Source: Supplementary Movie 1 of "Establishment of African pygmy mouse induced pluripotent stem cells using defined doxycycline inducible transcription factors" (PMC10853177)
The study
The authors introduce doxycycline-inducible reprogramming factors into tail-tip fibroblasts of M. minutoides, one of the smallest mammals, using PiggyBac plasmids, and test the properties of the resulting iPSC (induced pluripotent stem cell) lines, including which cell types they can form in culture and in animals.

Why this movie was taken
It belongs to the in vitro differentiation tests. iPSCs were grown in suspension to form embryoid bodies (EBs, floating cell aggregates), which were then placed in adherent culture so that cells could migrate out and form layered sheets. The movie shows such EB-derived cells. It is a single greyscale panel that looks like transmitted light, with no fluorescent marker visible and no labels on structures. The file has 49 frames; the frame interval, total duration and days in culture are not given. A scale bar is at lower right, but its length is not stated for the movie.

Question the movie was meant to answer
What do the cells that migrated from the EBs look like, and what, if anything, do they do during the recording?

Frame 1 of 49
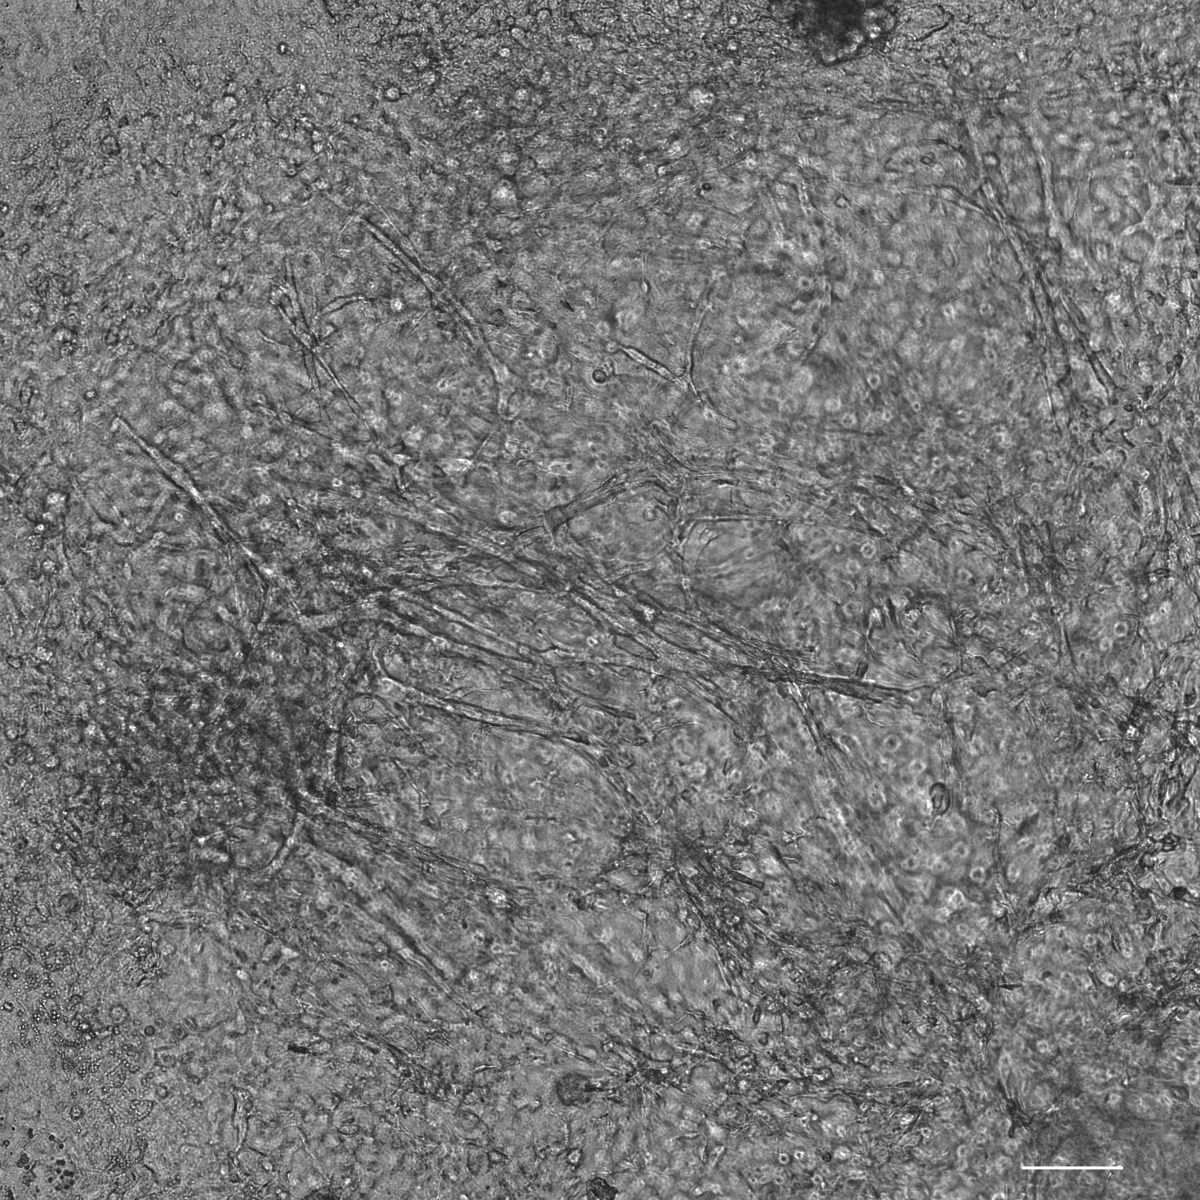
Pygmy mouse iPSCs that have left pluripotency have built a crowded, layered outgrowth around what is probably the flattened remains of an embryoid body, the dense, dark cell mass from whose edge many fibres fan out. In an embryoid body, cells signal to one another much as in an early embryo and adopt ectodermal, mesodermal or endodermal fates; once the aggregate attaches, its cells migrate out and keep maturing.

Two populations stand out here. Small, tightly packed cells form a continuous bed, and over it lie long, slender, smooth-edged fibres, each spanning many cell widths, some branching or converging, many gathered into roughly parallel bundles. Such shapes suggest skeletal myotubes, which in other cultures form when myoblasts align and fuse. Bundled fibroblasts, smooth muscle, endothelial cords or thick neurite bundles could look similar, and without a marker, visible striations or resolvable nuclei, I can't choose on shape alone.

Movement is the useful test. Muscle cells release calcium from internal stores, which lets myosin pull on actin, so they may twitch spontaneously and drag the attached sheet; migrating cells would instead change position gradually. A single frame shows the architecture at one instant, so whether any fibre contracts remains open.

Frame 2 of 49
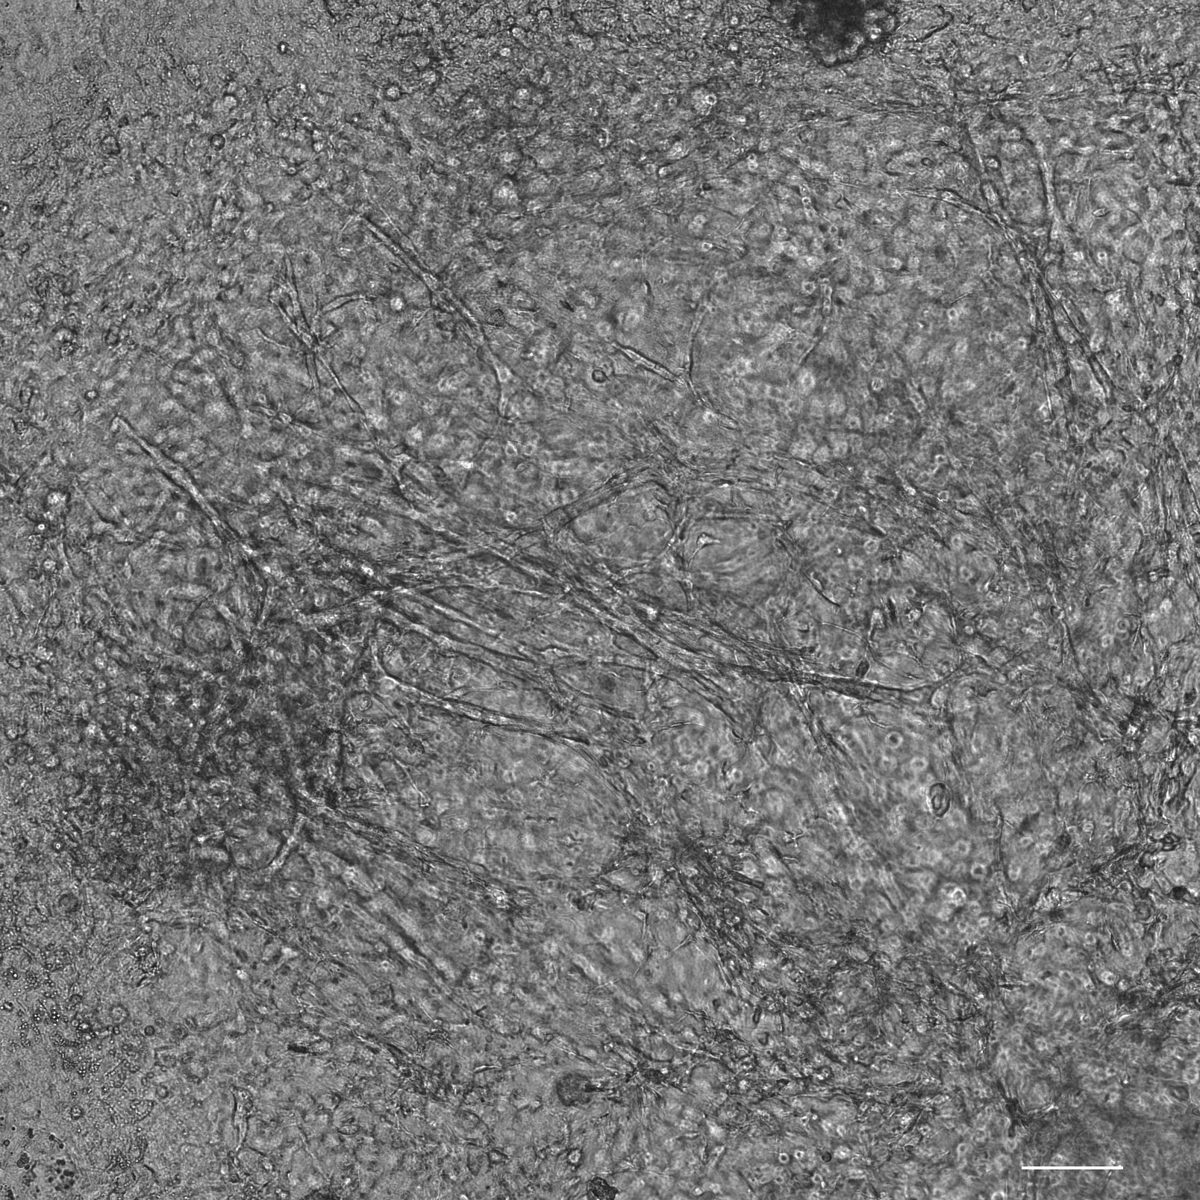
Part of the outgrowth is being pulled, most strongly away from the dark cell mass. The tissue between the dense clump at the top edge and the central bundle shifts toward the bundle by about 7% of the scale bar's length, while the bundle's far tip moves slightly the other way, so tissue converges between them. Rounded cells and fibres there also sharpen, the small spiky cell beside the bundle becomes crisp and a short fibre becomes visible. They keep their neighbours and branch points, so they were carried sideways and into focus and did not arrive or grow.

Tissue around the mass moves much less, and the lower margin hardly at all. Opposed, uneven movement argues against stage drift or a uniform refocus. Contracting cells could do this: if actomyosin generates tension in fibres attached to neighbours and matrix, a loosely anchored sheet can shift, tilt and buckle. Slow settling remains possible. With no known interval and no return to the starting position yet, a twitch isn't established, and the fibres' identity stays open.

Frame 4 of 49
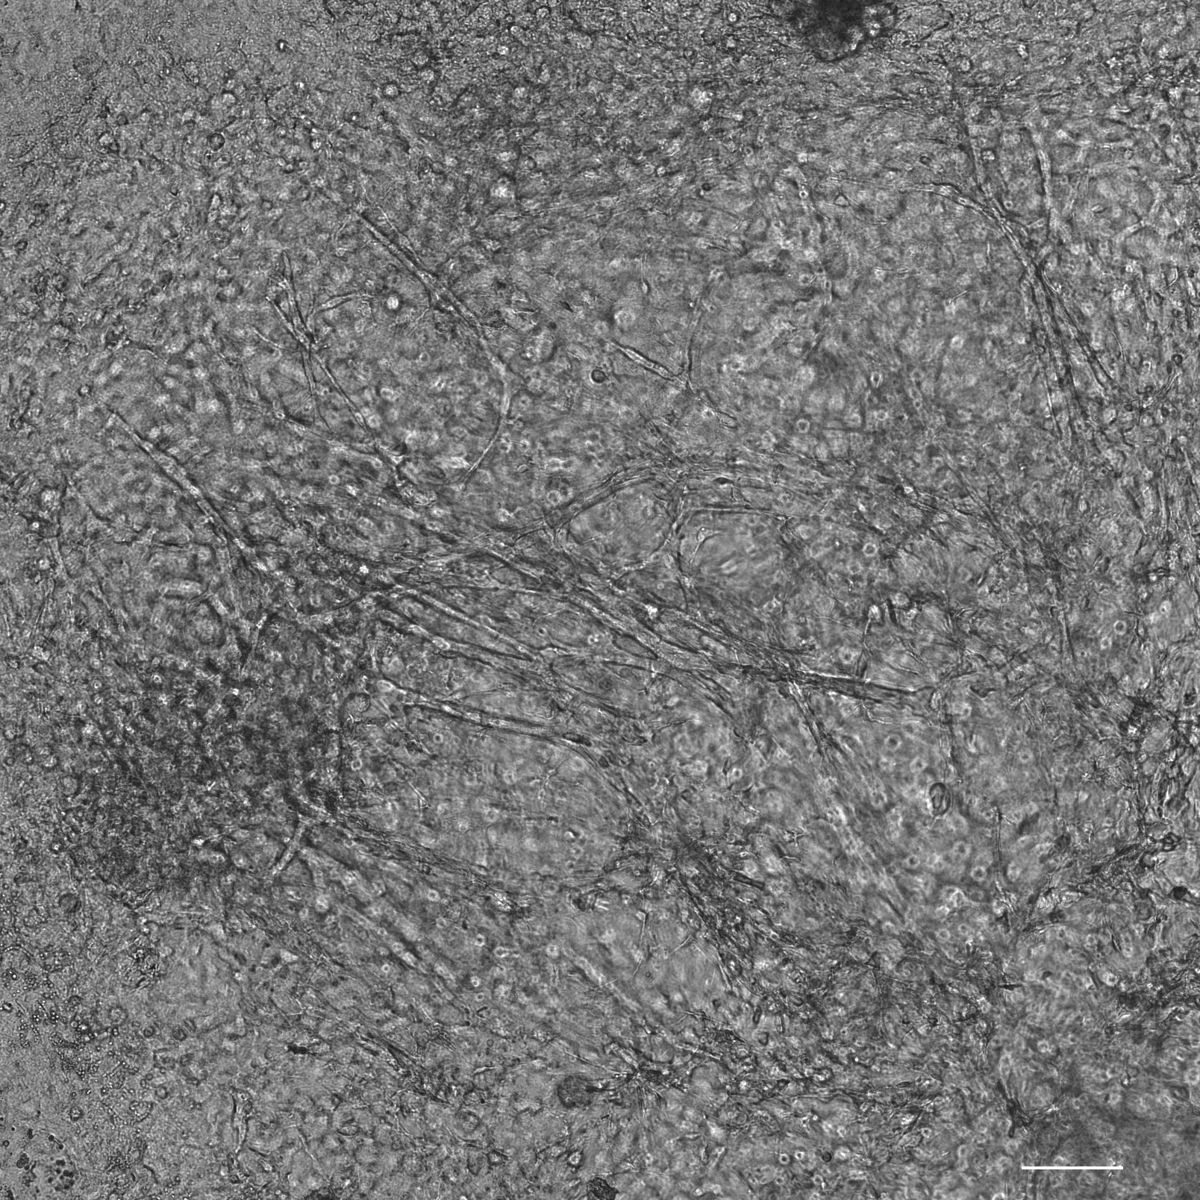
The outgrowth is now spreading back out as a connected sheet, which looks more like release than pulling. From frame 2 to 4 the tissue between the dense clump at the top edge and the central bundle slides back toward the clump by about 11% of the scale bar's length, undoing the shift of frame 2. Fibres above and to the left of the dark cell mass move up and outward by nearly as much, the bundle root on its lower edge drops, and the clump itself eases back a little. Only the lower margin stays nearly still, so stage drift is unlikely.

Depth changes too: the curved lower end of the upper-left fibre and the far ends of the upper-right bundle emerge, while a short fibre near the central bundle fades. These cells probably tilt through focus; none clearly grows, divides or changes neighbours.

Reversal within two frames fits cells that stop pulling, letting stretched neighbours and matrix recoil. A single pull and release is not yet a beat, so the movement doesn't identify muscle.

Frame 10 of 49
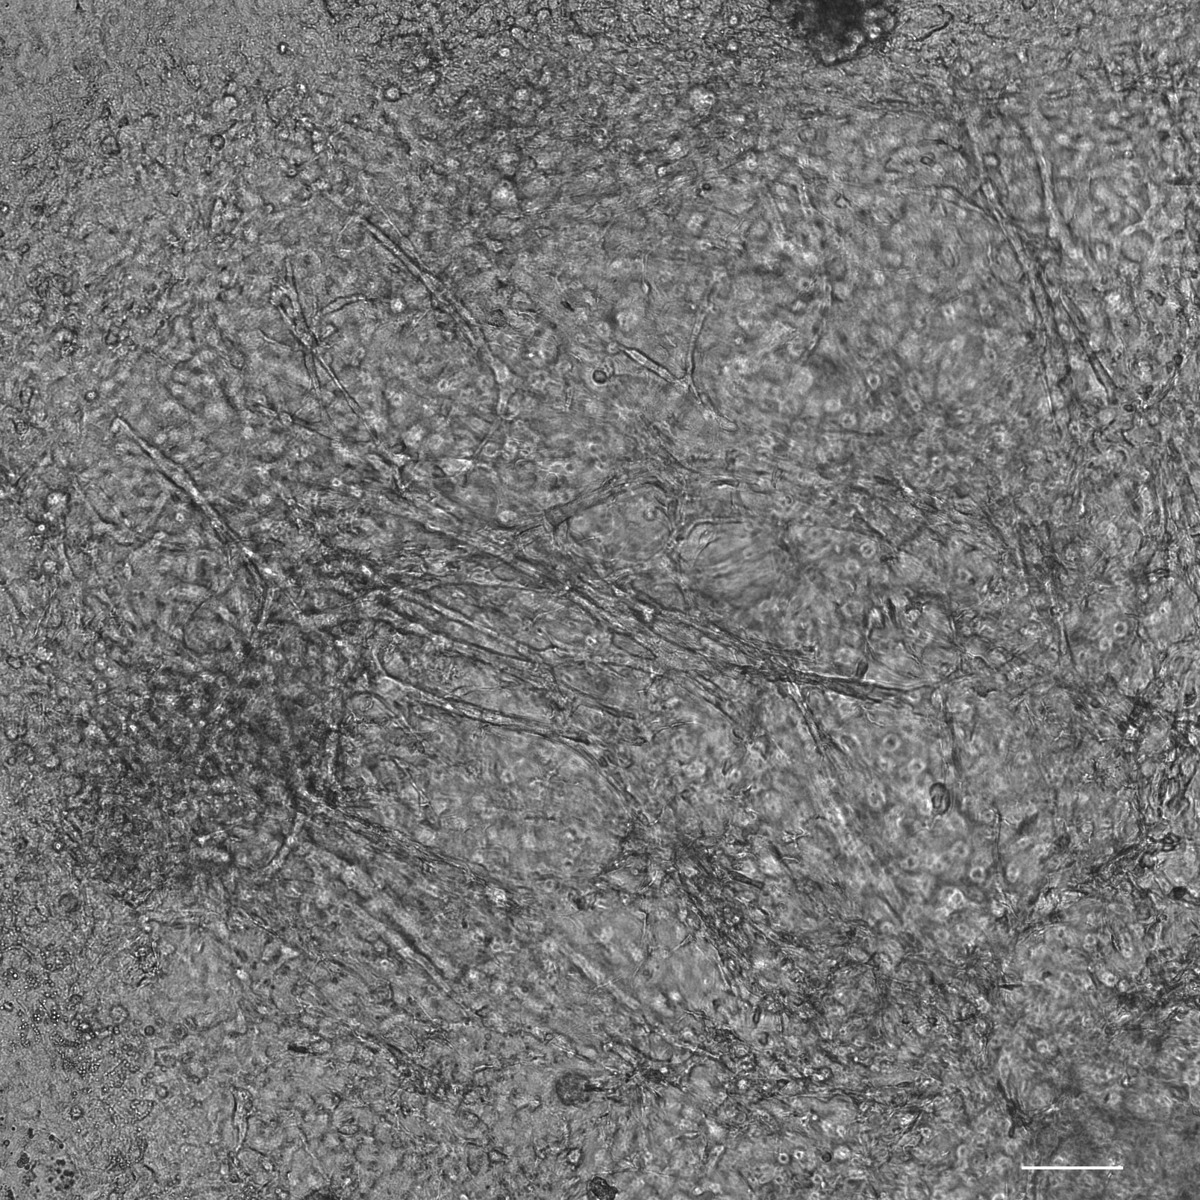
The outgrowth has most likely twitched. The sheet stays nearly still through frame 9, then shifts abruptly in frame 10. Fibres above and to the left of the dark cell mass move down and inward by about a tenth of the scale bar's length, while the bundle root on its lower edge shifts upward, so tissue converges there. Tissue between the dense clump at the top edge and the central bundle moves toward the bundle by a similar amount, and the clump follows it a little. The lower margin and the central bundle's far tip hold position, which argues against a stage jolt.

A rest followed by a sudden step fits an excitable cell: calcium released inside it would let myosin pull on actin, dragging attached neighbours. Migration or settling should be more gradual. The curved lower end of the upper-left fibre also fades, reversing its appearance in frame 4, so the drawn-in posture of the opening frames has come back.

This favours muscle, with long fibres suggesting skeletal myotubes, but cardiac cells elsewhere in the layer could also pull on them. Recovery and repetition would strengthen the case.

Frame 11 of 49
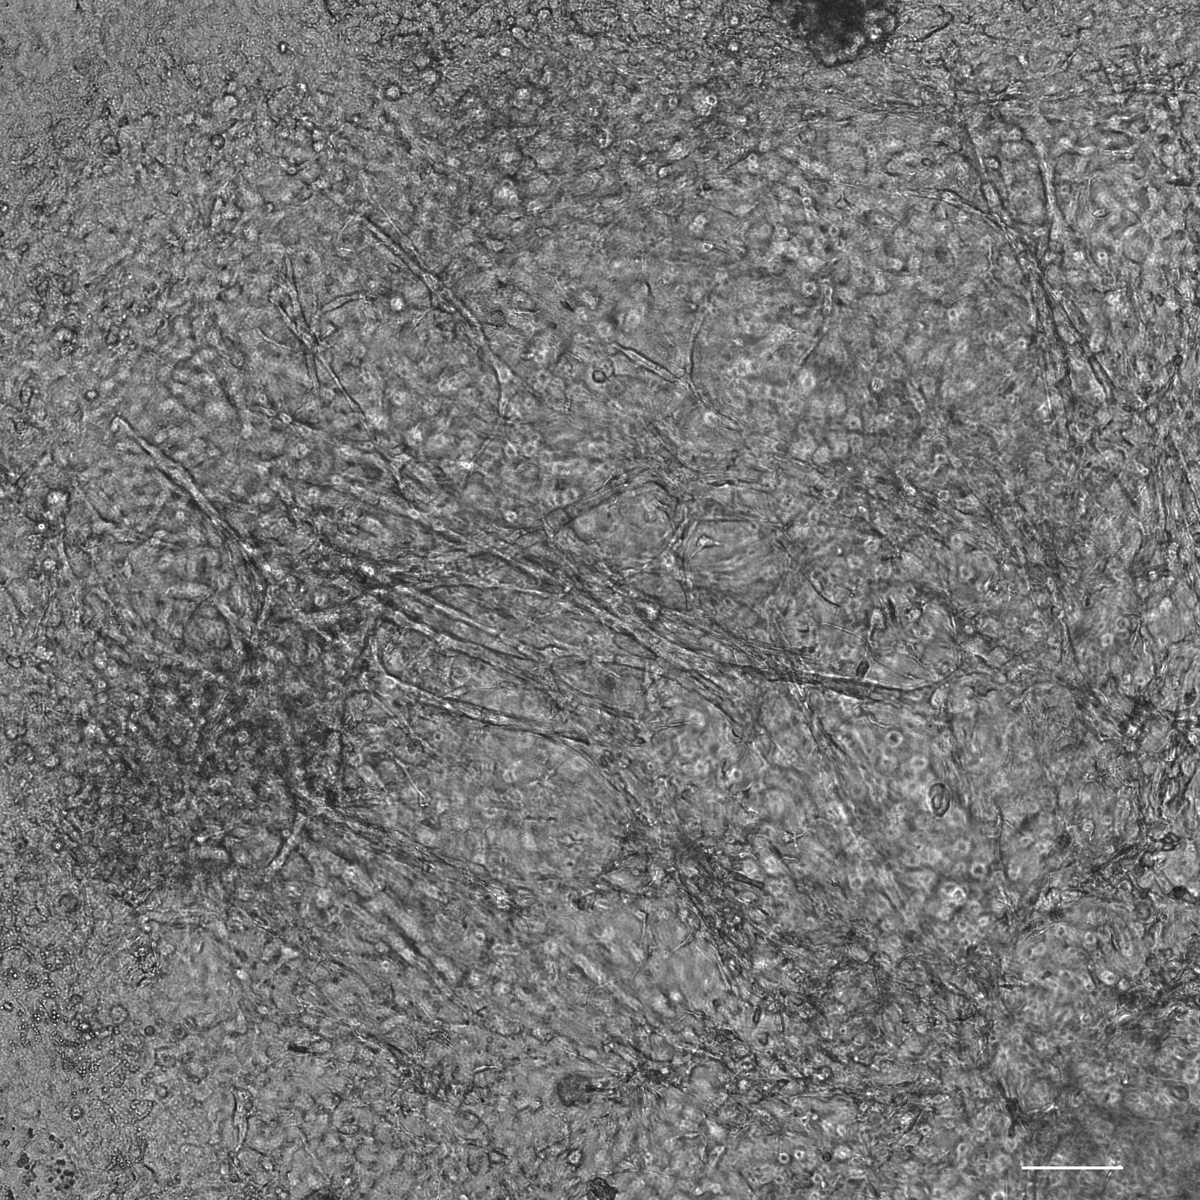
The contraction is still developing, and its strongest effect now lies far from the dark cell mass. From frame 10 to 11 the tissue around the mass stays drawn in, while the tissue between the clump at the top edge and the central bundle moves further toward the bundle. It has now shifted by about a sixth of the scale bar's length, more than anything near the mass. The clump is carried along slightly, and the central bundle's far tip moves the opposite way.

The upper-right bundle is about 5% shorter along its length than at rest, whereas the upper-left fibre is stretched by about 4%. Some fibres therefore lie in contracting tissue and others are passively pulled. The short fibre and spiky cell beside the central bundle also sharpen, as in frame 2, so the layer tilts as well.

This looks like the frame 2 posture about nine frames later, which weakens passive settling. Reversible deformation favours muscle cells, in which calcium rises and is pumped back into stores. A second contractile patch, or excitation spreading from the mass, could explain the late far movement. Two occurrences don't establish a rhythm, and skeletal versus cardiac origin stays open.

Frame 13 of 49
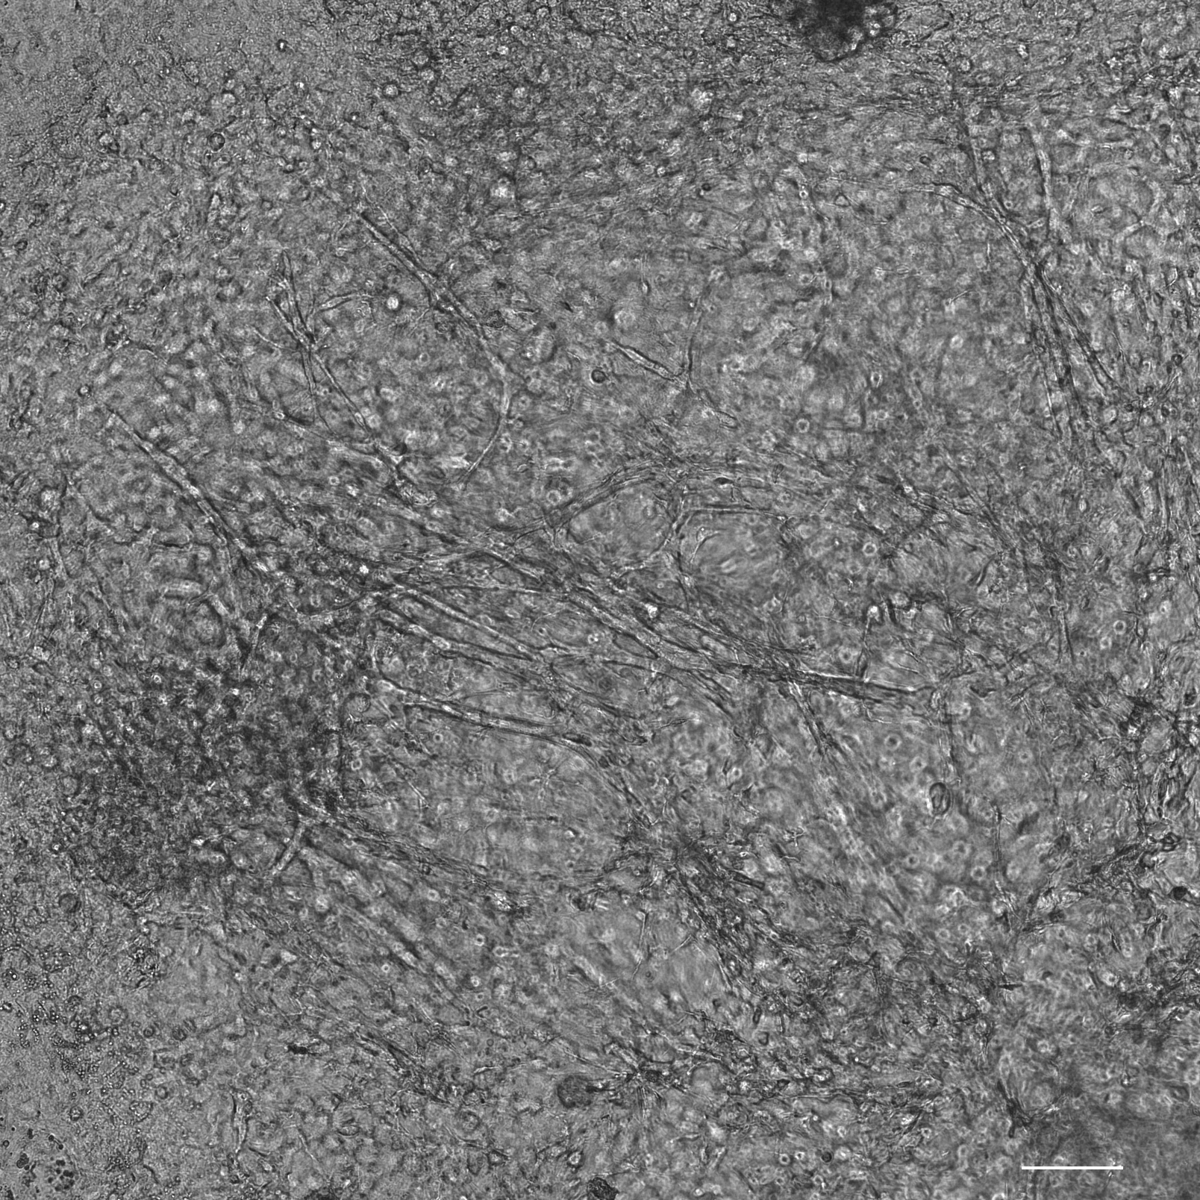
The contracting tissue is now probably relaxing, which supplies the recovery that was missing. The long fibre on the upper left of the dark cell mass slides back up and outward, while the bundle root on the mass's lower edge drops, so both reverse the inward pull of frame 10. The tissue between the clump at the top edge and the central bundle also recoils most of the way, a little later than the tissue by the mass, and the upper-right bundle regains nearly its full length. The upper-left fibre's curved lower end begins to show in frame 12 and is clear by 13. The lower margin barely moves, so the microscope stage isn't carrying the tissue.

This matches the frame 2 to 4 sequence, again about nine frames later, which supports a repeating twitch with an abrupt pull and a more gradual release. In muscle, such release follows calcium being pumped back into stores, while stretched matrix and neighbours recoil. If this is rhythmic, another pull is due around frame 19. Regularity wouldn't by itself separate cardiac cells from skeletal myotubes, since immature myotubes can also beat spontaneously in other cultures.

